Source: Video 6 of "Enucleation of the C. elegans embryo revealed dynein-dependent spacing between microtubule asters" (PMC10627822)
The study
The authors use genetics to make C. elegans embryos without chromosomes but with centrosomes (emb-27 mutant sperm, klp-18 RNAi oocytes). They film how centrosomes sharing one cytoplasm are positioned relative to each other, and test which genes and forces matter.

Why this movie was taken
It is one of the knockdown tests. An enucleated embryo was also treated with gpr-1/2 RNAi; gpr-1/2 is needed for the force that pulls on microtubules from the cell cortex. Single grey panel, all markers GFP: gamma-tubulin (centrosomes), histone H2B (chromosomes, including those in polar bodies) and a PH-domain membrane marker, whose signal was not detected in this individual. Each frame is a maximum projection of a z-stack (0.5 µm steps), 1 min apart; the clock runs 00:00 to 00:34 (h:min). The time window corresponds to the two-cell stage of control embryos; time 0 is when two separate spots of a sister centrosome pair were first detected. Yellow arrows in the first frames mark representative sister centrosomes. Scale bar 10 µm.

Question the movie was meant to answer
How do the positions of the centrosomes, and the distance between sisters, change over time when gpr-1/2 is knocked down in an embryo without nuclei?

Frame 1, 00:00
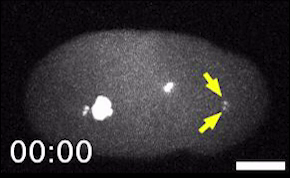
This is a one-cytoplasm C. elegans embryo with centrosomes but, by design, no nuclei, at a time when a control would be at the two-cell stage. Each centrosome recruits gamma-tubulin to nucleate microtubules. Normally, dynein on the nuclear envelope helps part duplicated sisters and holds them to the nucleus, while cortical GPR-1/2, with LIN-5 and dynein, pulls on astral microtubules. Here the nucleus is missing and cortical pulling should be strongly reduced, so the test is whether forces within the cytoplasm, such as dynein hauling organelles along microtubules or interactions between asters, can still separate and position centrosomes.

One sister pair has just become resolvable near one end of the embryo, its two dim gamma-tubulin spots only about 1 µm apart. A similar doublet near the opposite end, beside the largest bright mass, is probably the second pair, and the two lie nearly 30 µm apart. Their small, faint spots suggest they hold little gamma-tubulin, as expected early in the cycle. The large mass is far bigger and brighter, so it is probably H2B-labelled polar-body chromatin; the projection can lay surface polar bodies over the cytoplasm. The compact, bright, two-lobed body in mid-embryo could be polar-body chromatin too, or an extra centrosome pair that already holds more gamma-tubulin. With no membrane signal, I cannot check for internal partitions.

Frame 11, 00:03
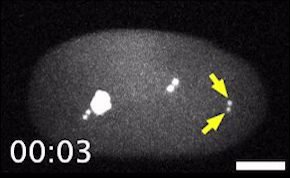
The centrosomes are accumulating gamma-tubulin, while their sisters part only slightly. In both faint pairs the spots become rounder and brighter, as expected when pericentriolar material builds up and microtubule nucleation rises. The marked sisters widen from about 1 to 1.4 µm, and the pair beside the large mass does much the same. Without a nucleus or full cortical pulling, this slow start probably reflects weak cytoplasmic forces or aster growth, which these markers cannot distinguish.

The two-lobed mid-embryo body resolves steadily into two round spots about 1.7 µm apart, in step with the other pairs. That favours a third centrosome pair, although one sperm should supply only two pairs at this stage; separating polar-body chromatin remains possible.

The cortex also relaxes as shallow indentations smooth out, so contractility is probably falling. Accompanying shape change could explain the marked pair's shift of under 1 µm toward its pole.

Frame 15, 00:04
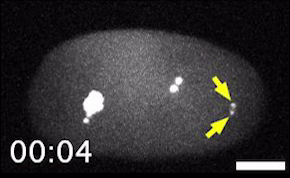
The sister centrosomes are still separating only slowly; the marked pair stays about 1.4 to 1.5 µm apart, hardly beyond measurement error, and the mid-embryo doublet goes from about 1.7 to 1.9 µm. Whatever parts sisters without a nucleus or full cortical pulling is still acting weakly.

Whole pairs move more than their sisters separate. The marked pair shifts nearly 1 µm, partly toward its pole, and the mid-embryo doublet moves about 0.7 µm toward the same end, keeping their spacing almost constant. Shared cytoplasmic flow or a slight turn of the embryo could carry both. Because the cortex at that end does not bulge outward, simple elongation, which I suggested earlier, explains this less well.

The large chromatin mass, probably a polar body, slides about 1.4 µm the opposite way and now overlaps the nearer sister of the adjacent pair. That centrosome is probably masked in projection rather than lost or captured, since its partner remains clear.

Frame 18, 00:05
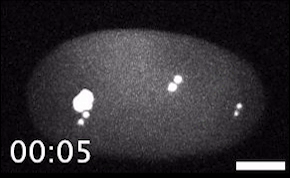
The two faint centrosome pairs are moving away from each other, each about 1 µm toward its nearest pole, so the gap between them grows from about 29.5 to 31.5 µm while the embryo's outline hardly changes. This opposite movement argues against the shared flow or embryo turn I suggested earlier. Repulsion between asters, outward cytoplasmic transport or leftover cortical pulling could each produce it, and without a microtubule marker I cannot choose.

Within pairs, separation remains slow: the marked sisters reach about 1.7 µm and continue to brighten, consistent with further gamma-tubulin recruitment. The centrosome that had merged with the large chromatin mass is distinct again, about 1.8 µm from its sister, supporting masking rather than loss. That mass moves about 2 µm toward the same pole, faster than the pair beside it, so the two are probably not rigidly linked.

The mid-embryo doublet drifts only about 0.4 µm, now away from the marked pair, with its spacing almost unchanged; its identity remains unsettled.

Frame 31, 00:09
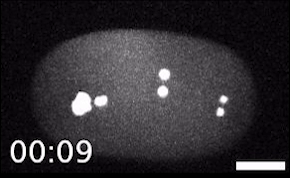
The outer centrosome pairs have reversed and now move inward, so centring can still occur with GPR-1/2 depleted. In normal one-cell embryos too, this knockdown leaves centring near normal (PMC5552355). The pair beside the chromatin mass swings past it and inward by about 5 µm, mostly in one minute, leaving the mass behind, which shape change alone would not explain. The marked pair travels about 3 µm from its pole at roughly 1 µm/min, but much of this is probably shared movement: the embryo's end there draws in by about 1.7 µm, and the mid-embryo doublet shifts about 2.4 µm the same way. The gap between the outer pairs falls from 31.5 to about 25 µm, so the outward shift at 00:05 was transient and mutual repulsion cannot dominate. Dynein hauling organelles along growing asters may supply the inward pull.

Sister separation speeds up: the marked sisters reach about 2.7 µm and the mid-embryo pair 3.4 µm, while their spots enlarge, as in centrosome maturation. The mid-embryo doublet is therefore probably a third centrosome pair; its origin is unclear. The inner pair's sisters blur together, probably because their axis has tilted in depth.

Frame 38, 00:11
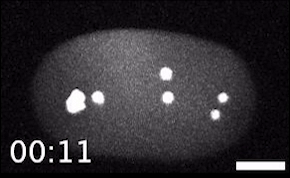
The sister centrosomes now part faster while their pairs largely stop centring, so separation does not depend on ongoing inward travel of the whole pair. The marked sisters widen from 2.7 to 3.8 µm and the mid-embryo sisters from 3.4 to 4.8 µm, roughly 0.5 to 0.7 µm/min, about twice the earlier pace. All four spots also enlarge, so stronger gamma-tubulin recruitment and growing asters probably give cytoplasmic dynein, or repulsion between asters, more microtubules to act on. The matching behaviour further supports the mid-embryo doublet being centrosomes.

Within both pairs one sister does most of the moving, about 1.1 to 1.6 µm, while its partner stays nearly still; the forces on each aster are therefore unequal.

The gap between the two outer pairs holds near 25 µm. The pair beside the chromatin mass even drifts about 1 µm back toward its pole, along with the mass, so the strong inward pull I inferred was brief there. Its sisters now overlap as one spot, probably aligned in depth, which hides their true separation.

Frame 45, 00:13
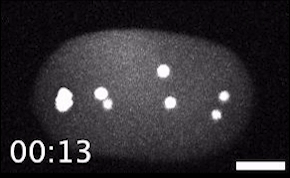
The sister centrosomes keep moving apart without nuclei or full cortical pulling, but each pair now has its own pace. The mid-embryo sisters widen from about 4.8 to 6.6 µm, near 0.9 µm/min, and both now travel, in opposite directions, so the one-sided movement seen earlier was temporary. The marked pair gains only about 0.3 µm, to 4.1 µm. Larger gamma-tubulin spots in the middle pair may mean bigger asters, and the cell centre offers more cytoplasm for dynein-driven transport; either could explain its lead, as could tilt hiding part of the marked pair's separation.

The third pair's overlapped sisters reappear about 2.5 µm apart, supporting alignment in depth, although this combines separation with rotation. One sister looks clearly smaller, so gamma-tubulin recruitment may be unequal.

That pair moves inward about 1.3 µm while the chromatin mass slides about 2.5 µm toward the pole. Their shared drift at 00:11 therefore did not reflect stable attachment, and centring has modestly resumed.

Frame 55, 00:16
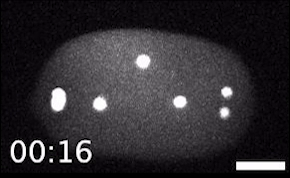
The mid-embryo sisters now separate rapidly, so strong forces can part centrosomes without a nucleus and with GPR-1/2 depleted. Their spacing grows from 6.6 to 8.0 µm in two minutes, then reaches 11.1 µm in the last minute, when one sister jumps about 4.4 µm. Dynein hauling cargo toward each aster, or repulsion between asters, may drive this.

Some of that jump is probably shared flow: in the same minute the other centrosomes and the chromatin mass shift by about 0.6 to 1.6 µm in one circulating sense. The shifts are too unequal for a rigid turn of the embryo.

The marked sisters stay 4.2 µm apart while their axis turns across the embryo and they drift about 1 µm poleward, so separation remains local to each pair. In the third pair, the smaller sister blurs and slips behind its partner, suggesting alignment in depth; fading with depth may explain the unequal gamma-tubulin I proposed earlier.

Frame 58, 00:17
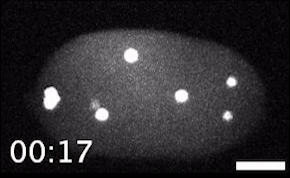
The sister centrosomes of two pairs are now parting fast, so strong separation survives GPR-1/2 depletion without a nucleus, but it comes late. The marked pair ends its stall, widening from 4.2 to about 7.0 µm in one minute as one sister moves about 2.3 µm and the other 0.9 µm away from it. A late start fits other work, in which gpr-1/2 knockdown delays the first separation of centrosomes in one-cell embryos (PMC5552355). The mid-embryo sisters reach about 13 µm, mostly by drawing apart along the embryo's long axis. Bursts this close in time may reflect a cell-cycle change in dynein transport or aster growth, though neither is visible here.

In the third pair, the bright centrosome shifts about 2.3 µm, exposing its sister as a dim blur about 2.5 µm away, no farther than when both were last resolved. That fits alignment in depth, with the sister now near or beyond the imaged volume, so their true separation is probably larger but cannot be said to have risen.

The end near the marked pair extends about 2 µm, which could carry its centre about 1 µm poleward but does not readily explain its sisters parting across the embryo.

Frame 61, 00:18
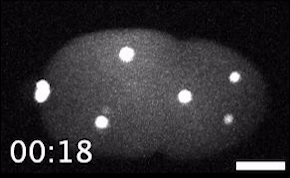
The cortex now starts to contract inward in a furrow, so the embryo is probably entering a cytokinesis-like phase without chromosomes. Facing indentations, each roughly 1 µm deep, appear on opposite sides between the two mid-embryo sisters, leaving one marked pair on one side and the third pair on the other. In normal embryos, asters can position RhoA-driven actomyosin between them as Cdk1 activity falls; something similar may happen here, although pseudocleavage-like contraction is possible.

Sisters keep separating: the mid-embryo pair widens from about 13.2 to 14.7 µm and the marked pair from 7.0 to 8.7 µm. Furrowing just after these bursts fits the cell-cycle timing I suggested, with mitotic exit a likely trigger. The furrow is too shallow to explain the marked pair's parting, which lies well away from it.

One marked sister dims, and the third pair's hidden sister fades further, while the other centrosomes stay bright. Drift out of the imaged depth is more likely than general gamma-tubulin loss. The chromatin mass moves about 2.3 µm to the embryo's edge, supporting its polar-body identity.

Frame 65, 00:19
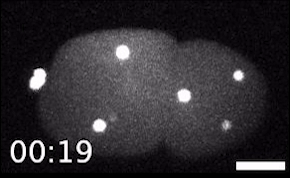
The contractile cortex is cutting deeper while the centrosomes keep spreading. The facing indentations sharpen and reach roughly 2 µm inward, and one shifts about 1 µm toward the marked pair's end, bringing the two more nearly opposite. The furrow runs close to one mid-embryo sister rather than midway between the two, leaving three visible centrosomes on each side, so if asters position it, their combined arrangement probably matters more than that pair alone. Deepening strengthens the cytokinesis-like reading, though the furrow could still regress.

The marked sisters widen from about 8.7 to 10.4 µm, both moving outward across the embryo, whereas the mid-embryo pair slows, gaining only about 0.6 µm to reach 15.3 µm. The third pair's faint sister now lies about 3.3 µm from its partner, up from 2.9 µm, so that pair is probably opening too. With cortical pulling reduced, cytoplasmic transport or aster repulsion remains plausible for all three; larger spacing may weaken repulsion. The dim marked sister looks patchier, so gamma-tubulin shedding now competes with depth as an explanation.

The two-lobed chromatin mass slides about 2.7 µm and now lies outside the cytoplasm's edge, confirming that it is almost certainly polar-body material.

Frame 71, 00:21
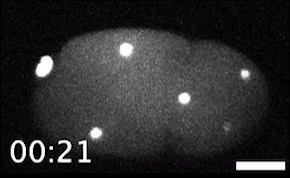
The centrosomes are now probably shedding gamma-tubulin, as expected at mitotic exit, while their spreading slows. The faint marked sister nearly vanishes, and its partner shrinks and turns patchy. One mid-embryo centrosome and the bright one in the third pair also get smaller, and the latter's hidden sister is no longer detectable. Loss in several centrosomes at different positions makes disassembly likelier than the depth drift I favored for the marked sister, although depth may add to it. The embryo's end near the marked pair seems to lead, and one mid-embryo centrosome stays large, so loss is not synchronous.

The marked sisters still widen from about 10.4 to 11.4 µm, mostly because one moves poleward, but at a third of the earlier pace; the mid-embryo pair stays near 15.4 µm. Smaller asters, or sisters simply being far apart, could explain this.

The furrow stalls: one indentation slides about 3 µm toward the marked pair's end and becomes shallower, while the opposite one broadens. The ring is probably poorly anchored, so regression remains possible.

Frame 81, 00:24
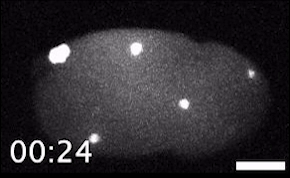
The embryo is probably leaving mitosis, with no sign of deep cleavage. One indentation shallows from about 1.8 to 1.2 µm and the other holds near 1 µm while sliding toward the marked end, so contraction is not progressing, although it has not clearly ended. Work on normal embryos offers a reason: losing GPR-1/2 together with central-spindle signalling makes furrowing fail (PMC7401816), and a cell without chromosomes should lack a proper central spindle. The outline alone, however, cannot exclude a membrane growing inside.

All the visible centrosomes lose gamma-tubulin, now including the large mid-embryo one, and the faint marked sister fades to the limit of detection by 00:24. Its partner and the third pair's centrosome become small and patchy, while the mid-embryo ones shrink but stay round. In one-cell embryos, gpr-1/2 knockdown removes the dramatic expansion of pericentriolar material and slows its loss only modestly (PMC5829501). That fits here, so dissolution after mitotic kinase activity falls probably suffices, perhaps with residual pulling.

Sister separation has largely ended: the mid-embryo pair slips from about 15.4 to 14.8 µm, and the marked pair levels off near 12 µm. Two shrinking centrosomes move about 1 µm outward, to near the cortex. One mid-embryo sister, the notch on that side and the polar-body mass shift the same way by about 2, 1.6 and 4 µm, which suggests cortical flow or partial turning more than sister-specific forces.

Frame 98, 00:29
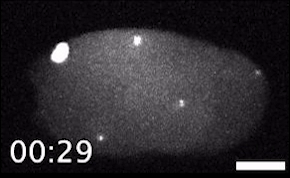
The centrosomes have now shed most of their mitotic gamma-tubulin and remain widely dispersed, so separation outlasts the large mitotic asters they probably carried. The faint marked sister shows once more at 00:25, then is lost. The four remaining centrosomes shrink steadily to small foci. By 00:29 the inner mid-embryo one resolves into two dots about 0.7 µm apart. That may be centriole disengagement, starting a new sister pair, or just leftover pericentriolar fragments; continued separation would favour the first.

The mid-embryo sisters widen only from about 14.8 to 15.7 µm, mainly because one creeps 1.8 µm toward the cortex. The remaining marked sister also drifts about 1.3 µm poleward, hugging the edge. Residual cortical pulling or flow could explain this slow outward drift.

The indentations briefly deepen at 00:25, then flatten, with one sliding several micrometres toward the marked pair's end. The outer furrow has therefore largely regressed. Whether the cytoplasm is still undivided is less certain: enucleated embryos with a working membrane marker can lay an internal partition across the cell while the outline stays almost smooth, and that marker is silent here.

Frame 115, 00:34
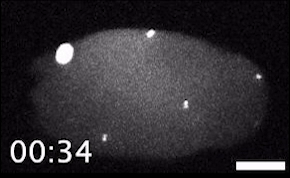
The centrosomes are probably entering another duplication cycle even though the embryo shows no outward cleavage. The inner mid-embryo centrosome keeps its two dots, now about 0.8 to 0.9 µm apart, and from 00:31 the third pair's remaining centrosome also resolves into two. Persistence, brightening and a second doublet make new sister pairs with renewed gamma-tubulin recruitment likelier than the leftover fragments I considered at 00:29. The remaining marked sister also brightens. A very faint spot near the marked end from 00:33 could be its lost partner returning, but this is uncertain.

The outer mid-embryo centrosome shrinks to an elongated spot, reaches the embryo's edge by about 00:31, then slides along it, moving about 3 µm in all. Other centrosomes and the polar body shift only about 0.9 µm the same way, so shared drift explains part of this; cortical flow or residual pulling may add the rest. The original mid-embryo sisters remain about 16 µm apart.

Shallow indentations near the marked end deepen briefly around 00:32, then relax, so cortical contraction again leads to no lasting furrow. Internal membranes remain unseen, so an inner partition is still possible.

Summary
Centrosomes recruit gamma-tubulin, which nucleates the microtubules on which positioning forces act. With no nucleus and cortical pulling reduced, dynein-driven transport through the cytoplasm or repulsion between asters could separate sisters; neither is visible here. From 00:00 to 00:09, the centrosomes brightened and sisters parted slowly (marked pair about 1 to 2.7 µm). The two outer pairs first moved apart, then inward by 00:09, partly with a shared shape change. The mid-embryo doublet proved almost certainly to be a third pair, and separated first, reaching 11.1 µm by 00:16. The marked pair stalled near 4.2 µm, then widened quickly to 10.4 µm between 00:16 and 00:19. A furrow formed from 00:18, as expected around mitotic exit, but its outer indentations largely regressed by 00:29. Gamma-tubulin fell from about 00:21, one marked sister was lost after 00:25, and separation slowed. The dispersed centrosomes ended small, several near the edge, and two became doublets by 00:34, probably starting another cycle. Whether a membrane divided the cell inside cannot be seen.

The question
In this gpr-1/2 knockdown embryo, sisters still separate extensively, but late: the marked pair goes from about 1 µm (00:00) to 2.7 (00:09), 4.2 (00:16) and 11.4 µm (00:21); the mid-embryo pair reaches 3.4, 11.1 and 15.4 µm at the last three times. In the paper's enucleated embryo without this knockdown (Video 4), the marked sisters are already about 5 µm apart at 00:04 and 10 µm at 00:07, when this pair is at 2.4 µm. Strong cortical pulling therefore probably drives the early, fast separation, while other forces can still produce wide final spacing. This agrees with delayed separation after gpr-1/2 knockdown in one-cell embryos (PMC5552355). In Video 8, where the dynein light chain DYRB-1 is depleted as well, sisters also stall near 4.2 µm, until 00:18, then part to about 14 µm by 00:24, so the late burst does not need full DYRB-1 and may depend on residual dynein, aster repulsion or cortical flow. Each comparison is one embryo against one, and clocks start at first detection. Projection underestimates depth separation, especially in the third pair, whose one sister is lost from view.

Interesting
First, three pairs appear where two are expected. Enucleated embryos in Videos 4 and 7 also carry extra centrosomes, so this may be common in this background. An extra sperm-derived centriole set or an earlier duplication or segregation error could explain it. I am fairly confident of the count, but not its cause. Filming from fertilization with labelled sperm centrioles would test it.

Second, the mid-embryo centrosomes are larger than the marked ones from the start, and the marked end, away from the polar body and so probably posterior, loses gamma-tubulin first (00:21). In normal embryos PLK-1 is enriched in the anterior (PMC7859328) and posterior pericentriolar material disassembles faster (PMC5829501), so polarity might persist in one cytoplasm. Confidence is moderate for the difference, low for the cause, since depth may dim spots. Deeper stacks with PLK-1 and PAR-2 markers, then par RNAi, would help.

Third, a furrow forms without chromosomes, close to one mid-embryo centrosome, then moves and flattens (00:18 to 00:29). GPR-1/2 loss combined with central-spindle defects makes furrowing fail in other work (PMC7401816), which could apply here. I am confident of the outer furrowing, not of its failure inside, since Video 4 builds a partition behind an almost smooth outline. A working membrane marker with RhoA and myosin would settle it.

